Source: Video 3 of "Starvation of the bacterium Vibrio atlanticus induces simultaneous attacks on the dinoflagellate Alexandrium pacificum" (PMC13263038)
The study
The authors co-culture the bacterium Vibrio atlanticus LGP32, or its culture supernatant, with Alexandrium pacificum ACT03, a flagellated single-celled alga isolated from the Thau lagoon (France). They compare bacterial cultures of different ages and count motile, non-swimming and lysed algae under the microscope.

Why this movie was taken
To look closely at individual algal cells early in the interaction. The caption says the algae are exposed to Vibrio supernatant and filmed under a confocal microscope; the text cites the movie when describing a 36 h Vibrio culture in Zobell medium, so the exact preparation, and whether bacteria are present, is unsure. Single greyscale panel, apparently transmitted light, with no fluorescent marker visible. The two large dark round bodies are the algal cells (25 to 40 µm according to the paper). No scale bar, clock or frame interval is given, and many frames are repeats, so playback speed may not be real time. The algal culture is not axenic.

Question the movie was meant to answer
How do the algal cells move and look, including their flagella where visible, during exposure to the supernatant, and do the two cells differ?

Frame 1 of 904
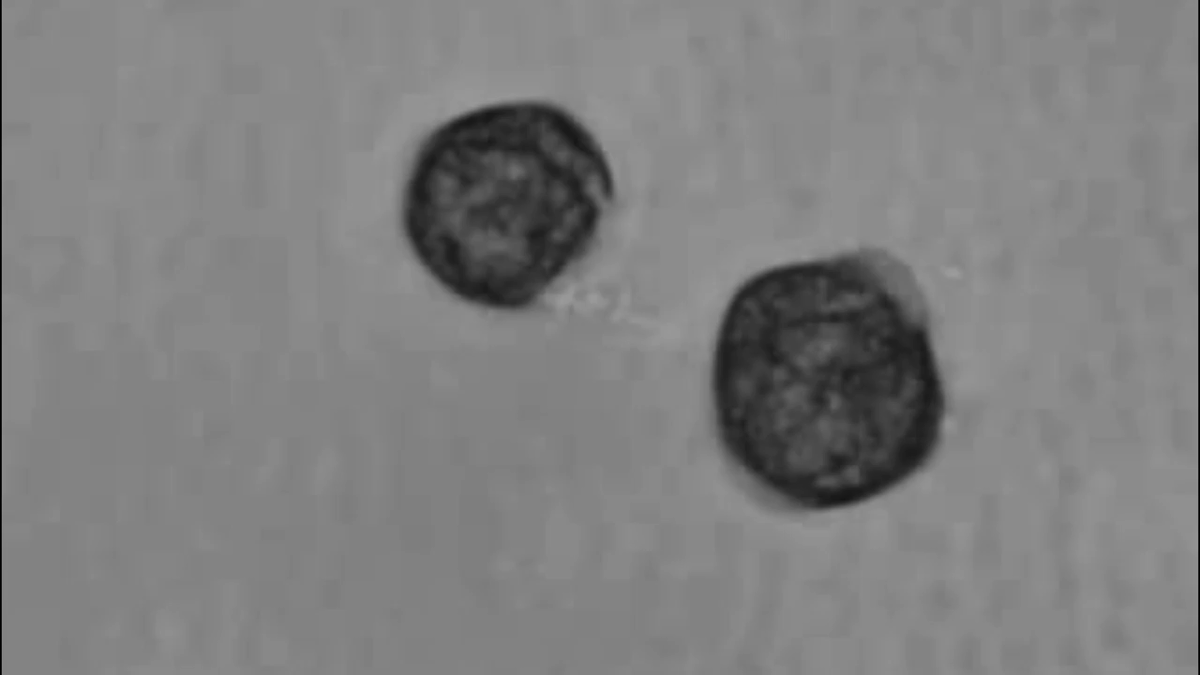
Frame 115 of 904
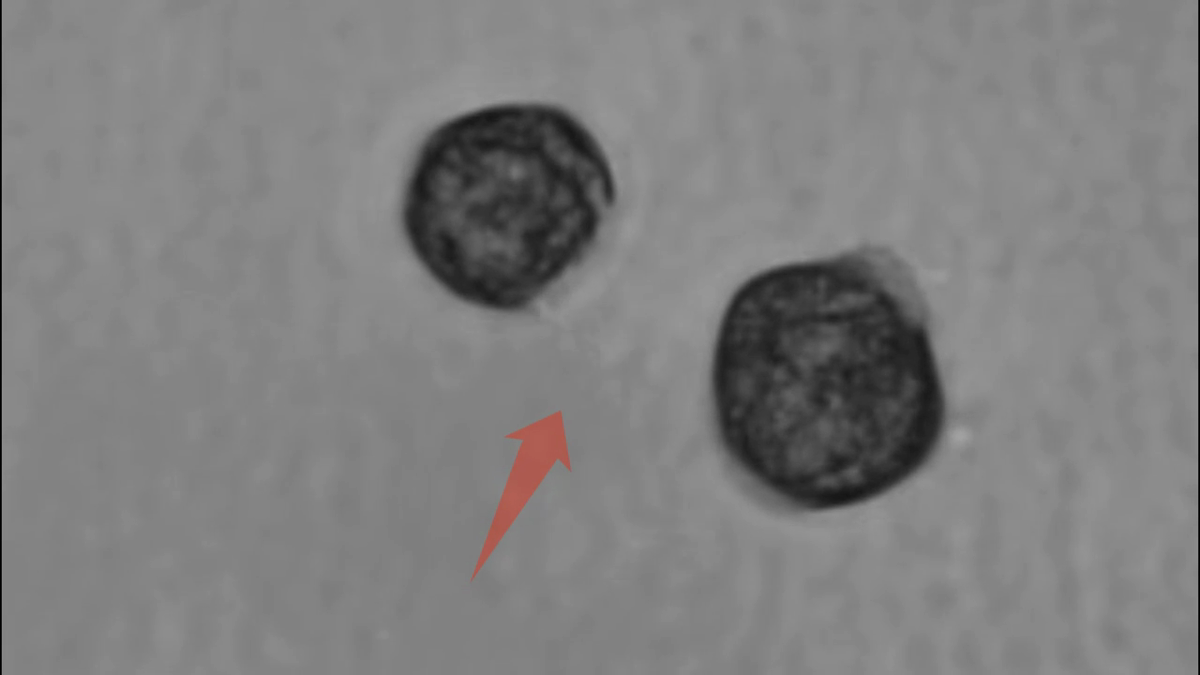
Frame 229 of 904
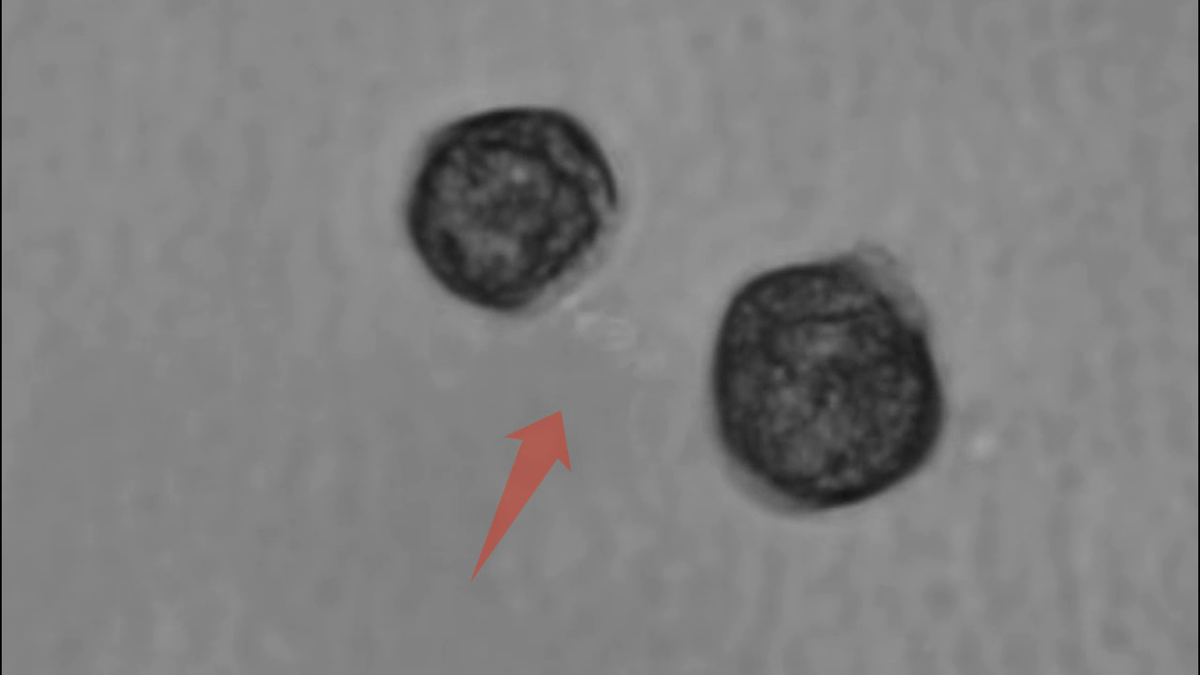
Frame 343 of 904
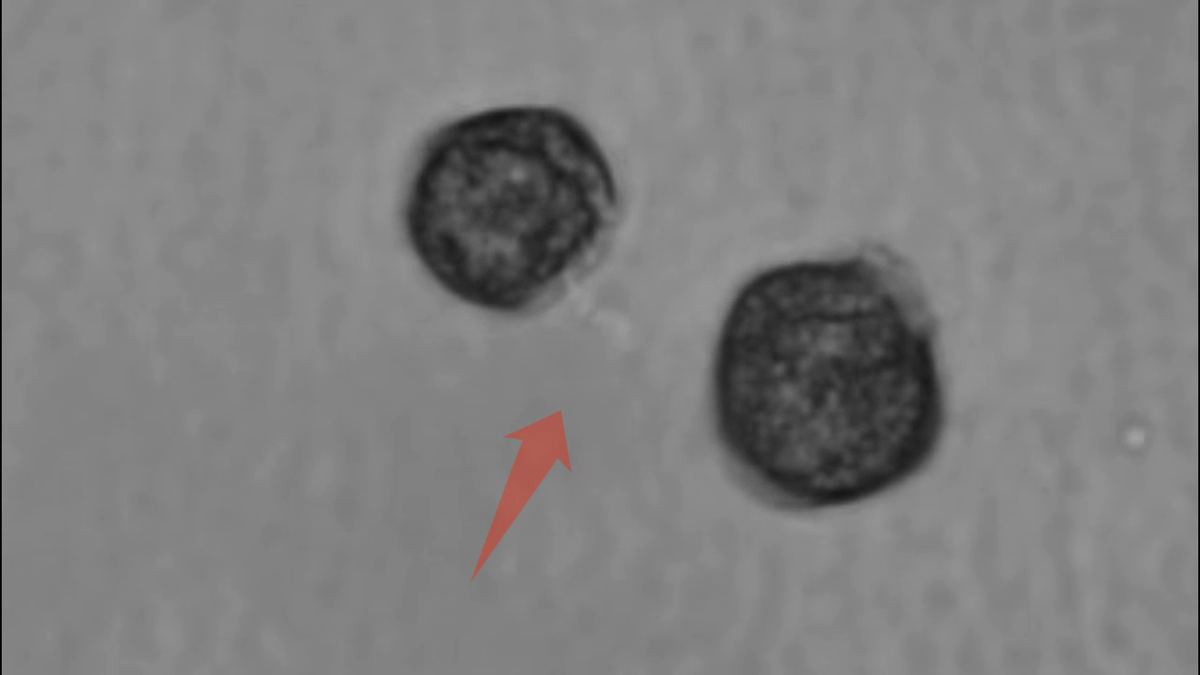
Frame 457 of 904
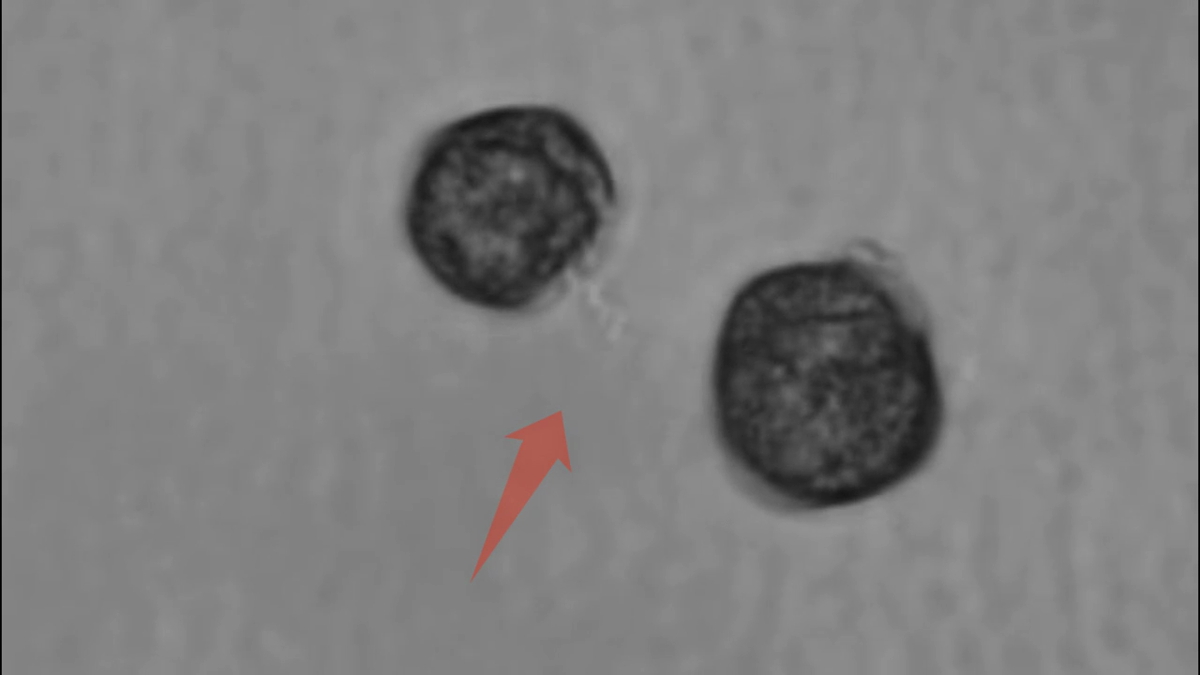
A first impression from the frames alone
A cell that neither swims nor spins still moves an attached, probable flagellum and rocks on the spot. Seen: a faint strand keeps its base at one place on the smaller cell while its outer part extends, kinks, shortens, swings and reappears. The body turns by up to about 16° and swings back without travelling, and the contents stay dense. Established: the longitudinal flagellum of a dinoflagellate pushes and steers, while the transverse one drives spin. Inference: failure to swim need not mean a stopped axoneme. The cell may be held by glass or mucus, or may have lost transverse drive while the longitudinal flagellum still works. A count of 'non-swimming' cells would then pool tethered-but-beating cells with truly paralysed ones.

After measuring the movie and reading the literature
Stuck algal cell still moves its flagellum
In one clip, one algal cell exposed to bacterial supernatant stays in place yet rocks by up to about 15 degrees while a thin flagellum-like strand on its edge keeps moving; the authors already use this very cell as their example of a flagellum that no longer works properly.

What cannot be tested comes first: no untreated or fixed cell was filmed, and repeated frames and a missing clock forbid tracing a bending wave. The one runnable test of cause, strand angle against body angle, was weak and inconsistent (r = 0.11, -0.58 and 0.30 in three shells).

An Alexandrium cell normally swims with a longitudinal flagellum that pushes and steers and a transverse one linked to spin (established knowledge). The first reader proposed that the smaller cell neither swims nor spins, yet still works an attached flagellum and rocks.

As an observation this holds, for 1 of 2 cells in clip 1. A bright, kinked strand sits in one sector of the cell edge and changes shape; its intensity fluctuates three to four times as much as background. The body turns up to 15 degrees and swings back while its centre moves less than 2% of a diameter on each axis. Inner and outer rings, and left and right halves, give the same angle. The neighbour is still through the largest turn, though it turns up to 5.75 degrees late in the clip. The strand's base wanders by about 10 degrees, and a focus change near frames 217-250 (inferred) probably explains some disappearances.

The best reading is an attached flagellum still active on a cell that does not get away. In clip 2, where no strand is visible, what is probably the same cell turns by no more than 1 degree. But the biggest turn happens while little strand is visible, so the causal link is a coin-toss. A particle drifts in jerky steps, so flow is possible, although it did not move the neighbour early on. Whether the cell is glued to glass, caught in mucus, missing its transverse drive or poisoned cannot be told. None of the 4 other movies shows the behaviour; two could not, and in the other two a faint strand could be missed.

The source paper already uses this cell. It says the flagella no longer functioned correctly, causing irregular swimming, and cites the left cell of Video 3; cessation and detachment follow. The movie's arrow points at the strand. Not reported are the rocking angle, the lack of travel here, and the caution that counts of motile and non-swimming cells (Fig 3A, Methods) do not score beating. That caution is a reasonable methods remark, but beating without travel is ordinary in tethered cells such as sperm (abstract openings only). Searches found no study scoring beat in dinoflagellates exposed to algicides. One cell cannot show how common this is. Low interest.

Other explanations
(a) Passive motion in flow or from passing objects, about 15%. For: a floating particle moves right in jerky steps, about 990 to 1170 px between frames 269 and 349; clip 2 debris drifts right; the neighbour's late turn begins while that particle passes. Against: the neighbour is still during the first and largest rocking, and the strand kinks and folds, which a limp filament in slow steady flow should not do (inference).
(b) Mucus, ejected material or a damaged, partly detached flagellum that is not powered, about 10%. For: it looks thick and kinked, and Fig 3A1 shows short crumpled detached pieces. Against: it stays rooted and keeps changing.
(c) Compression, focus or camera artefact, under 3% for the rotation (four readings agree); focus probably explains part of the strand's appearing and vanishing.
(d) Ordinary surface-stuck Alexandrium with no supernatant effect: cannot be excluded without an untreated movie. It rivals the cause of the halt, not the motion.

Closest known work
Nearest, opened: PMC13263038 (source): same cell, same strand, called malfunctioning with irregular swimming. Left as new: only the rocking measurement in 1 cell and the remark that stuck and paralysed cells are not separated.
PMC3953379 (Vibrio sp. BS02 fatty acid against Alexandrium tamarense, opened by keyword): a Vibrio algicide on a related alga; the passages returned held no flagellar movement.
PMC9024950 (Shewanella Y1 against A. pacificum, opened by keyword): same alga species; the passages returned held no flagellar observation.
PMC5680276 (tethered human sperm rotate about the tethering point; abstract opening only, not opened): same mechanical principle, other cell type.
PMC8159377 (tethered mouse sperm beating; abstract opening only, not opened): beating without travel is a standard preparation.
PMC7591879 (stressor-induced ecdysis in Prorocentrum cordatum; abstract opening only, not opened): another dinoflagellate stress response.
The searches found no paper measuring beat in dinoflagellates scored as non-swimming; they cover only open PMC titles and abstracts.

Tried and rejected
Coupling between strand angle and body rotation: weak and inconsistent in sign across shells, against the causal reading. Strand timing: decorrelates like background, so no beat rate was derived. Automated rotation of cells in Videos 4 and 5: rejected, values hit the search limits and correlations fell as low as -0.13; only a visual check of one cell was used. A beating strand on the larger cell: its upper-right flap changes (margin SD 2.9 at 285 degrees) but no clear filament was seen.

